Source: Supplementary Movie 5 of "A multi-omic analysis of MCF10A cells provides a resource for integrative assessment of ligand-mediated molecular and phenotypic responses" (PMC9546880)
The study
The authors treat MCF10A cells, a non-transformed human mammary epithelial line, with a panel of ligands (EGF, HGF, OSM, and BMP2, IFNG or TGFB each combined with EGF) or PBS as control, and measure cell behaviour and molecular state over 48 h.

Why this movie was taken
It is one of seven live-cell movies, one per condition. The label in the frames reads MCF10A, EGF; the order of conditions in the supplementary list does not match this number, so the treatment is taken from the label. Cells were seeded on collagen-1, kept 18 h in medium without EGF and insulin, then given EGF (10 ng/ml in the methods) at 0 h. Single panel, phase contrast, no fluorescent marker, IncuCyte FLR, 10X objective, one image every 30 min for 48 h. The clock at lower right gives hours after ligand addition. No scale bar.

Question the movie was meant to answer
How do the number, shape, arrangement and movement of the cells change, if at all, over 48 h with EGF?

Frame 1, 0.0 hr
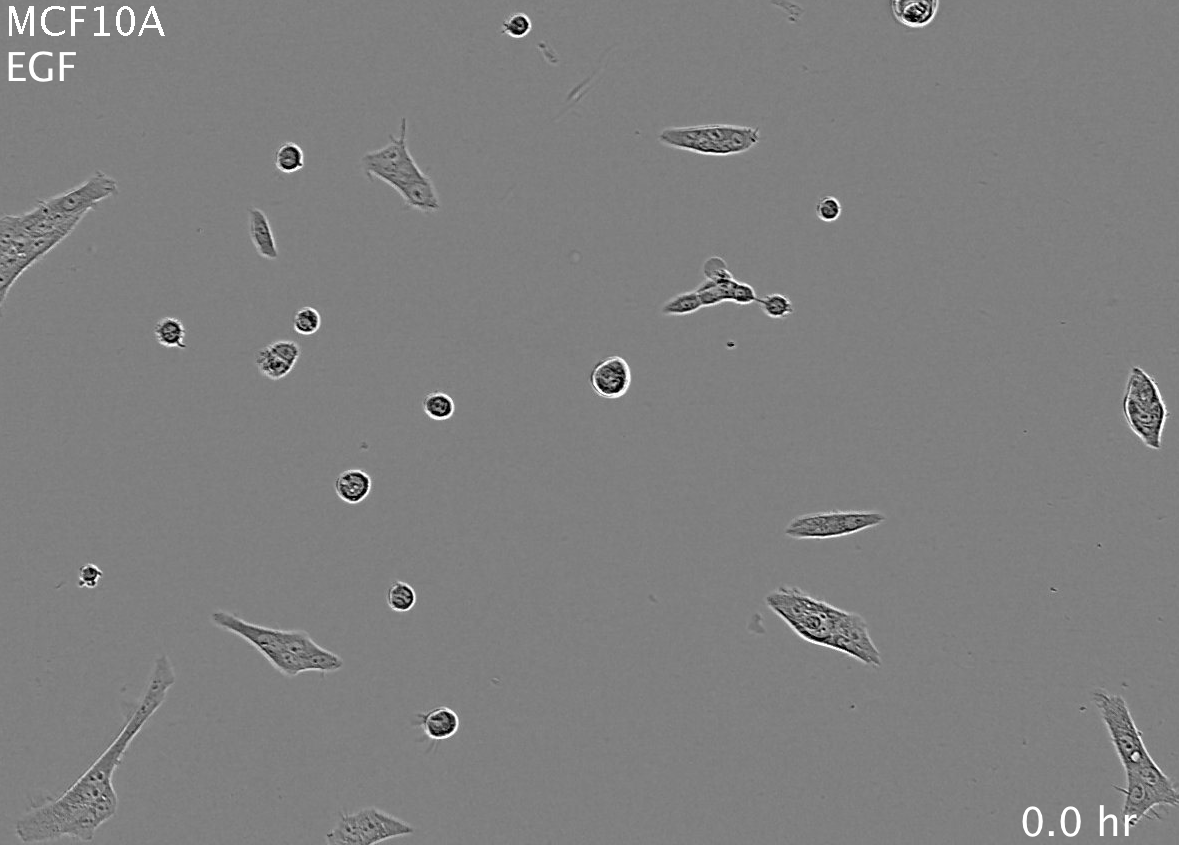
MCF10A cells are non-transformed mammary epithelial cells that grip collagen through integrins, pull neighbours into islands through E-cadherin junctions, and depend on supplied EGF to divide and migrate. When EGF binds its receptor, EGFR, it activates ERK and PI3K–AKT signalling. In other work on these cells, this drives Rac- and actin-based lamellipodia within minutes to hours, while cell-cycle entry from G1 takes many hours longer. Adding EGF after 18 h without EGF and insulin therefore asks how far one ligand restores spreading, movement and division, and whether cells move alone or stay together.

At 0 h the population still shows the deprived state. Cells are sparse, and many are alone, compact and refractile, so they have little contact with the collagen. Several of these carry fine spikes, probably retraction fibres or filopodia left as they pulled in. Others are flat but narrow, spindle-shaped singles or groups of a few cells joined side by side, with smooth edges and few broad lamellipodia, as expected when protrusive signalling is low. Some round cells could be in mitosis or dying, but low growth-factor input makes poor spreading the likelier reason for most; whether they flatten after EGF will tell.

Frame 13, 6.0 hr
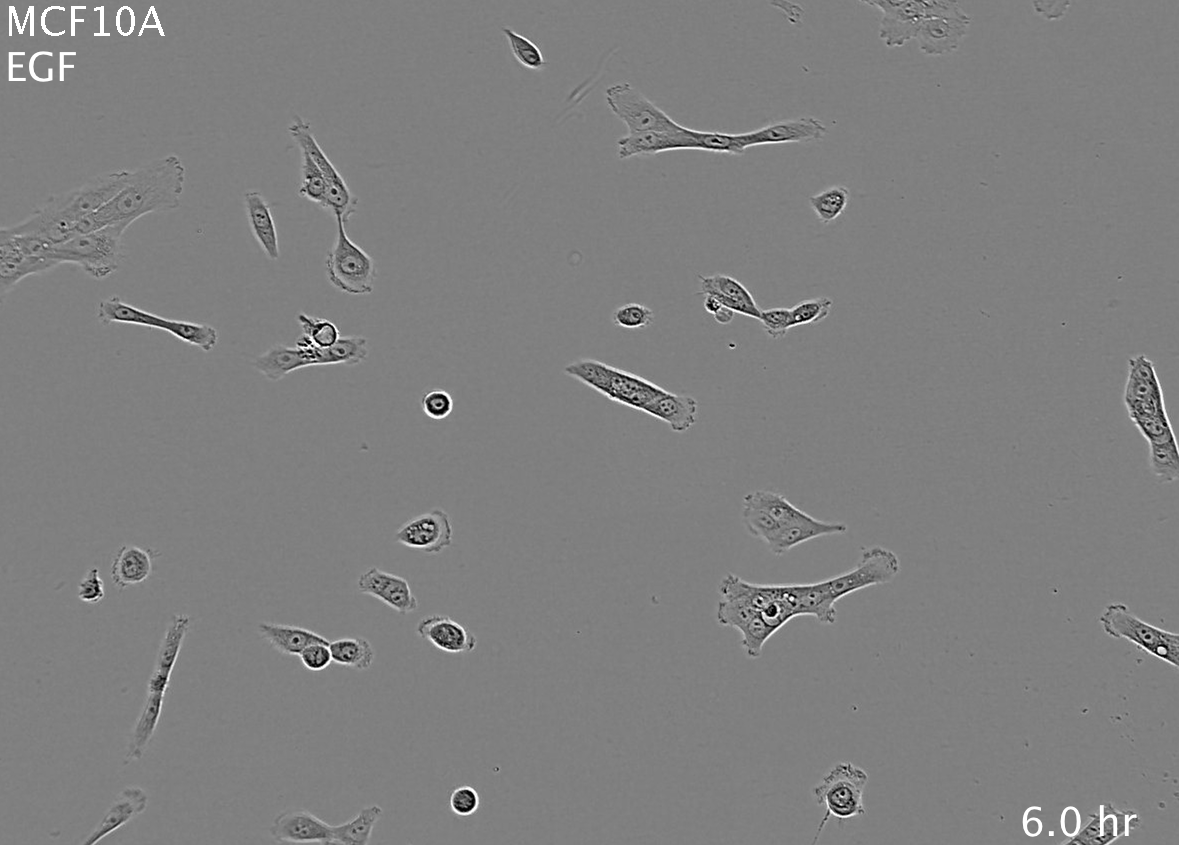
EGF is restoring spreading and movement before any clear rise in cell number. Ruffled lamellipodia appear on some island margins by 1 h, but most rounded cells flatten only from about 3 h, at different times. EGFR signalling through PI3K and Rac probably extends actin-rich edges that integrins then anchor to collagen. The large central round body flattens between 2 and 3 h, then lengthens to reveal several nuclei, so it was probably a tight cluster rather than the single cell I implied; a smaller one stretches into a two-lobed pair.

Flattened groups already pull apart. The group at the right edge releases a cell by 3 h, and three more groups draw out thinly linked bodies by 5 h. Two of these lose their leading cell by 5.5 h, and it shortens into a compact single; only the upper-left group closes up again by 6 h. Traction can therefore already beat cadherin adhesion and rear attachment.

A few isolated cells are still round. One beside a spread pair is ringed by bleb-like vesicles, possibly dying. Another, near the bottom, was ruffled at 5.5 h and is a smooth, bright sphere at 6 h, as on entering mitosis. I see no completed division.

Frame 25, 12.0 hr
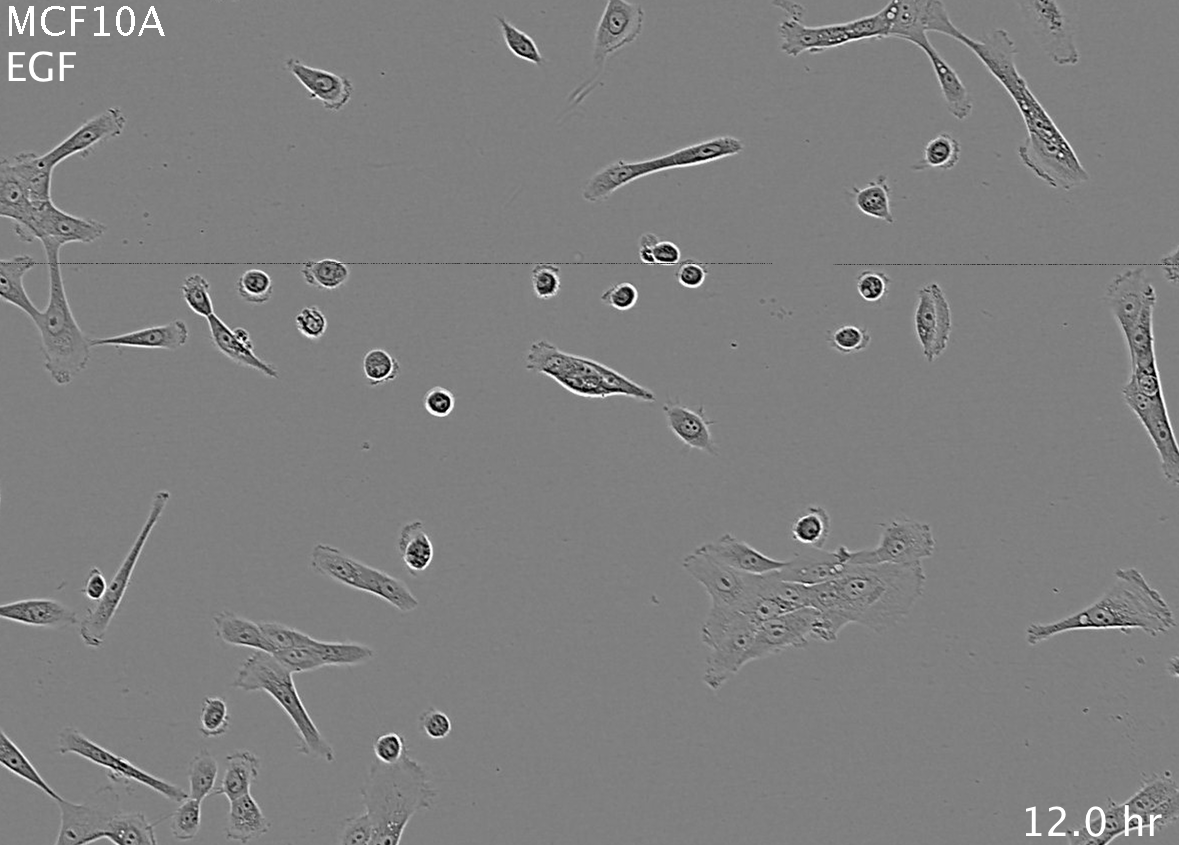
EGF-treated cells have moved from spreading into active migration, and the first divisions are visible. The smooth round cell near the bottom is a tight round pair by 6.5 h, and its two halves respread and crawl apart as spindles by 7.5 h. A flat cell below the upper-left group rounds at 7 h and is two respreading cells by 7.5–8 h; one at the left-edge island rounds at 10.5 h. Divisions this early probably come from cells already past the G1 block when EGF arrived, because entry from G1 takes longer.

Many small groups break up. In the central chain two leading cells pull away from about 9 h, their links thin to tethers by 11–11.5 h, and both have parted by 12 h, one as a spiky single; probably leading-edge traction overcame cadherin adhesion and rear attachment. A leader of the lower central island also drags a long tail that snaps by 11.5 h. By contrast, the rest of that island flattens with broad lamellipodia.

Compact singles are now more numerous, many ruffled and moving, so roundness no longer simply means deprivation. One isolated round cell still hardly moves. The vesicle-ringed cell moves off, leaving vesicles on its neighbour, which weakens my suggestion that it was dying. Dispersal and entry from outside, besides division, explain the extra cells.

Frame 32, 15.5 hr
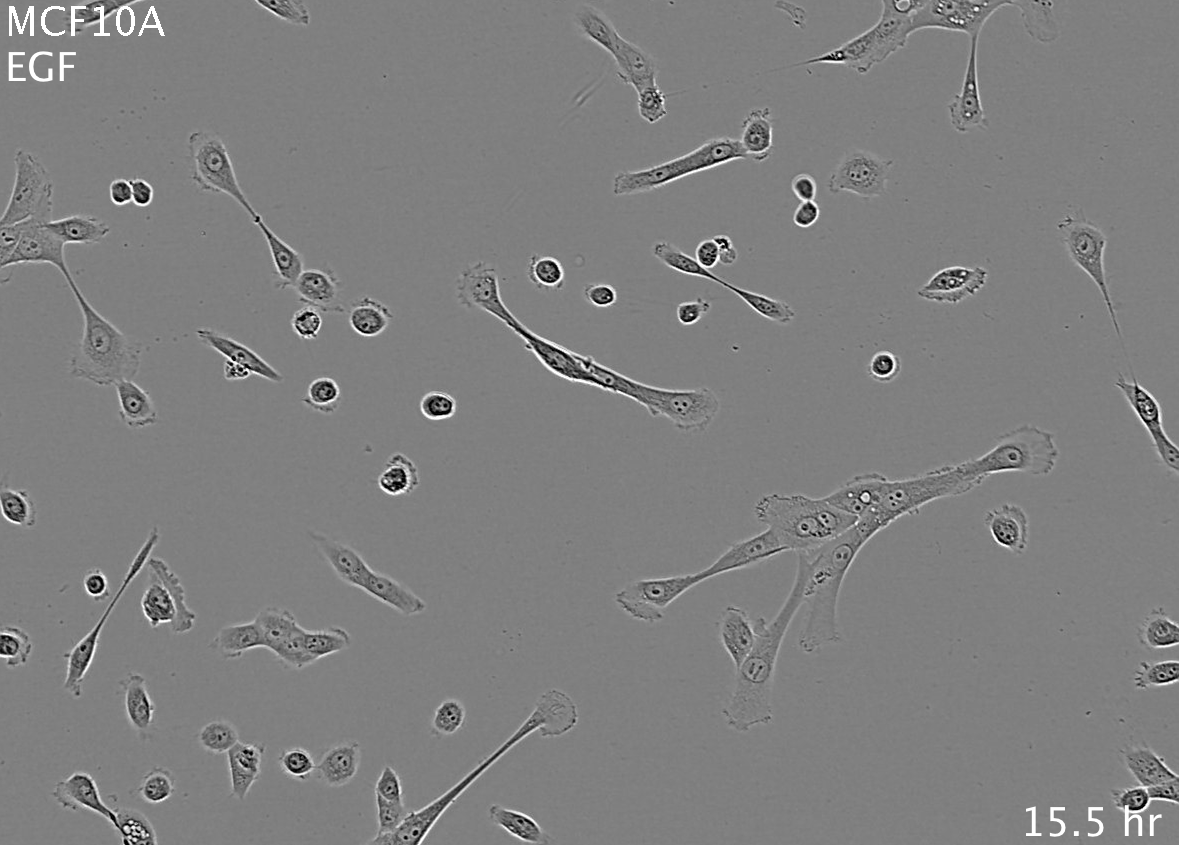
EGF-treated cells now divide more often while they migrate. In the upper half, several single rounded cells become pairs of smaller, equal round cells within an hour or less, two of them between 15 and 15.5 h. Pairs formed by 14–14.5 h flatten and move apart as spindles within about an hour. That sequence fits cytokinesis better than chance meeting, though chromosomes cannot be seen. The rise after scattered earlier divisions suggests cells re-entering the cycle under ERK signalling, but some of these dividers may still have been past G1 when EGF arrived.

Migration remains partly collective. The lower central island stretches from a sheet into branching arms, each led by a cell with a broad lamella; competing leaders probably pull against cadherin junctions that still hold. The small four-cell group also stays joined, while the cell beneath it detaches by 14 h and migrates away. The single that parted from the central chain rejoined it by 13 h, so that break, which I described as a completed separation, was reversible.

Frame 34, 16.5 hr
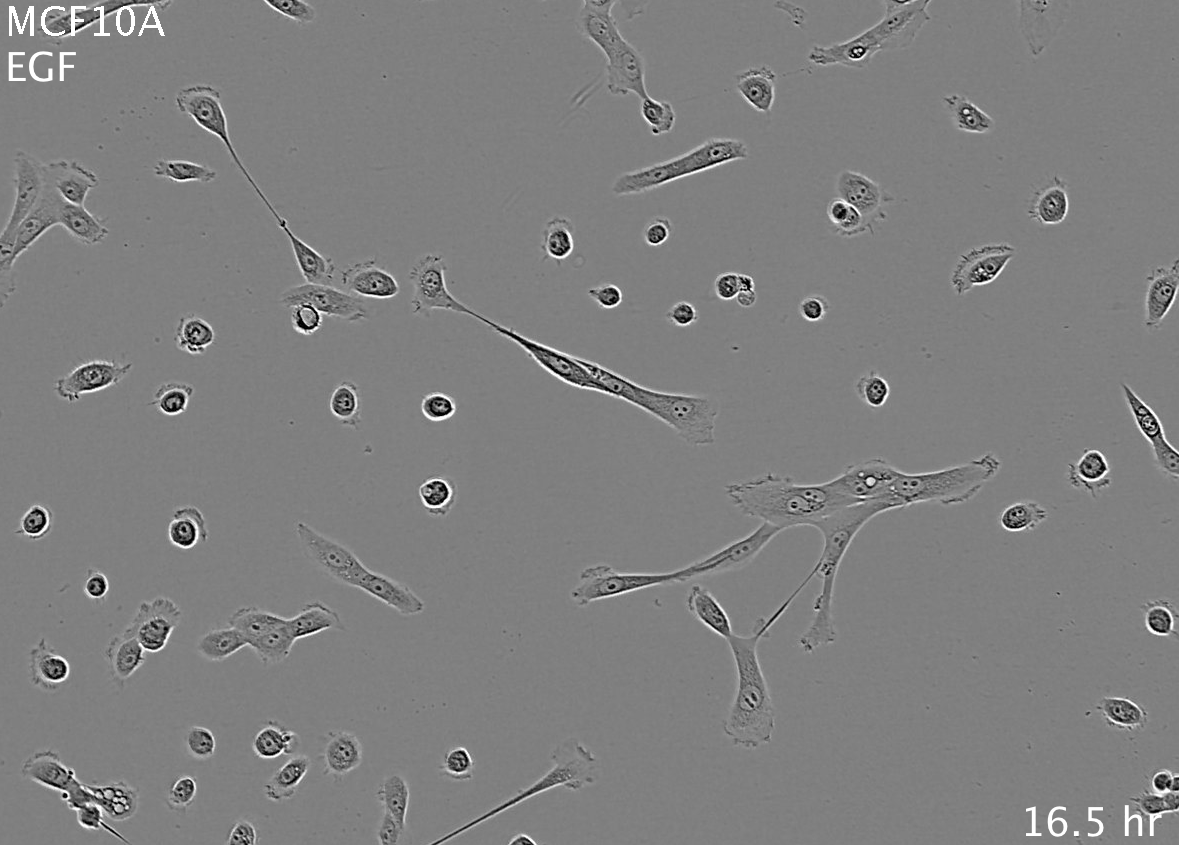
Scattering now dominates, as protruding cells break stretched connections and pull their tails in. The cell at the foot of the left-edge island loses its long link and becomes a free spindle. At the far right and upper right, cells on drawn-out tails detach and shorten into compact, ruffled singles. Two tethered spindle pairs part within 30 min and at least three of the four cells recoil, probably through actomyosin contraction once rear attachment fails. This supports compactness as a phase of movement rather than of deprivation.

In the upper left, one round pair flattens within 30 min, then separates: one cell becomes a spindle while the other apparently joins the island, as expected of daughters respreading. The other new pair stays rounded beside a flat cell, so its division is less certain. I see no clear new division.

The lower central island still holds, but its right-hand leader loses its broad lamella and retracts, while its lower arm thins to a tether. The small four-cell group stays joined.

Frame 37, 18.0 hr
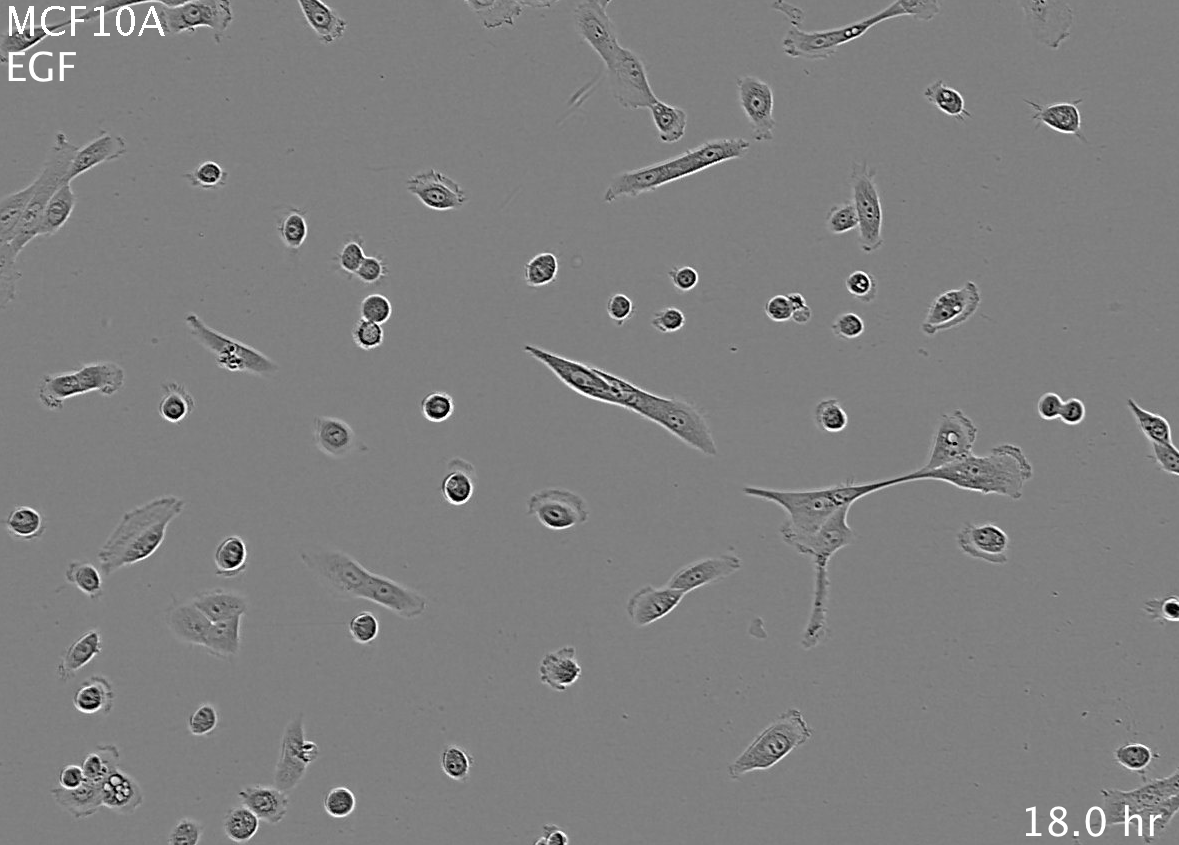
Traction is now breaking even groups that had held, without dissolving all cadherin contact. The lower central island sheds its left arm by 17 h and its thinly tethered lower cell by 17.5 h; that cell rounds up, then respreads into a flat, elongated migrant by 18 h. The rest of the island is stretched to a narrow bridge. The four-cell group loses its right-hand leader, which draws out a tether by 17.5 h and recoils into a round cell by 18 h, while the other three stay closely packed and flat. Detachment therefore probably reflects a leader outpulling its weakest junction rather than general junction loss.

Division continues too. On the right, one bright round cell becomes a joined pair of equal round cells between 17.5 and 18 h, probably cytokinesis. On the left, a flat cell at 17 h is replaced by a round pair at 17.5 h that respreads, still joined, by 18 h: probably a rapid mitosis, although rounding itself was not caught.

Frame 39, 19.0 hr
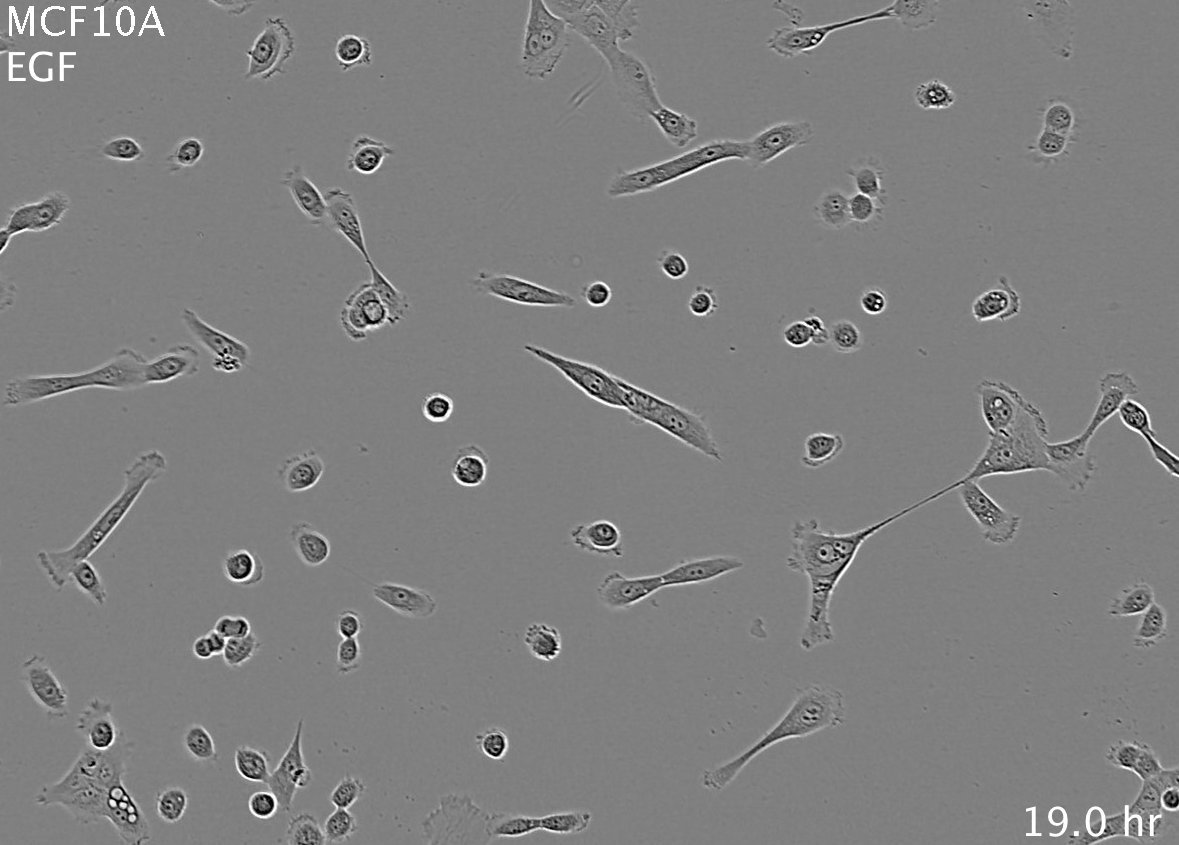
EGF-treated cells now divide in a cluster, which suggests that many passed the G1 block together after EGF arrived. In the remaining three-cell group, flat cells narrow by 18.5 h; by 19 h two have apparently rounded into adjacent, constricting doublets beside a third, still-spread cell. Their near-synchrony may reflect shared ancestry. In the upper right, a spindle beside a small cell is round at 18.5 h, and three cells lie there at 19 h, so rounding before division is caught again, as in the first divisions. Round pairs also replace singles in the upper right, and lower left of centre.

The pair formed by 18 h on the right respreads within an hour, supporting cytokinesis, and apparently joins the neighbouring island, bridging it to the cells at the edge. Daughters can thus rebuild contacts as well as scatter.

Traction continues to part others: the left-edge island loses cells and a flat pair below centre-left separates. The lower central island's bridge thins to a long tether, still unbroken.

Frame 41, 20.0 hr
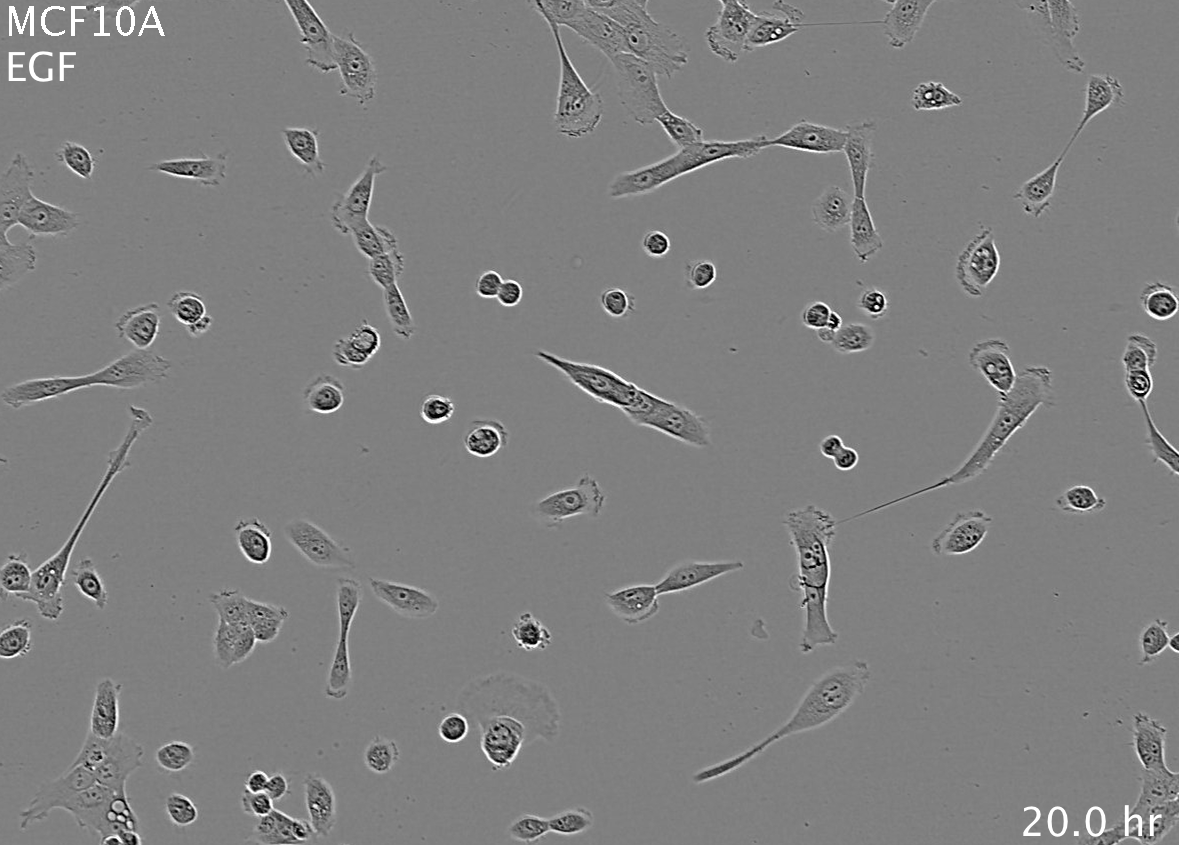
EGF-treated cells now pass through mitosis quickly, and the whole sequence is visible. Just left of centre, a spindle cell is round by 19.5 h and a joined pair of round cells by 20 h; the compact single right of centre does the same. In the three-cell group, earlier doublets respread while a neighbour rounds at 19.5 h with a dark central bar, possibly a metaphase plate; by 20 h the group is flat and cohesive. This strengthens the case for clustered division.

Daughters from the upper-right 19 h pairs regrip collagen and crawl apart, one pair drawing out a thin tether. Some tethers are therefore probably post-mitotic links rather than torn old junctions. The other pair, from the cell seen rounded at 18.5 h, respreads into joined spindles and meets the upper chain, extending it.

The bridge to the right-edge cells, by contrast, is lost by 19.5 h, so that contact was transient. The lower central island's tether thins to a thread whose attachment is now uncertain. Near the bottom, a cell advances behind a broad, fan-shaped lamella.

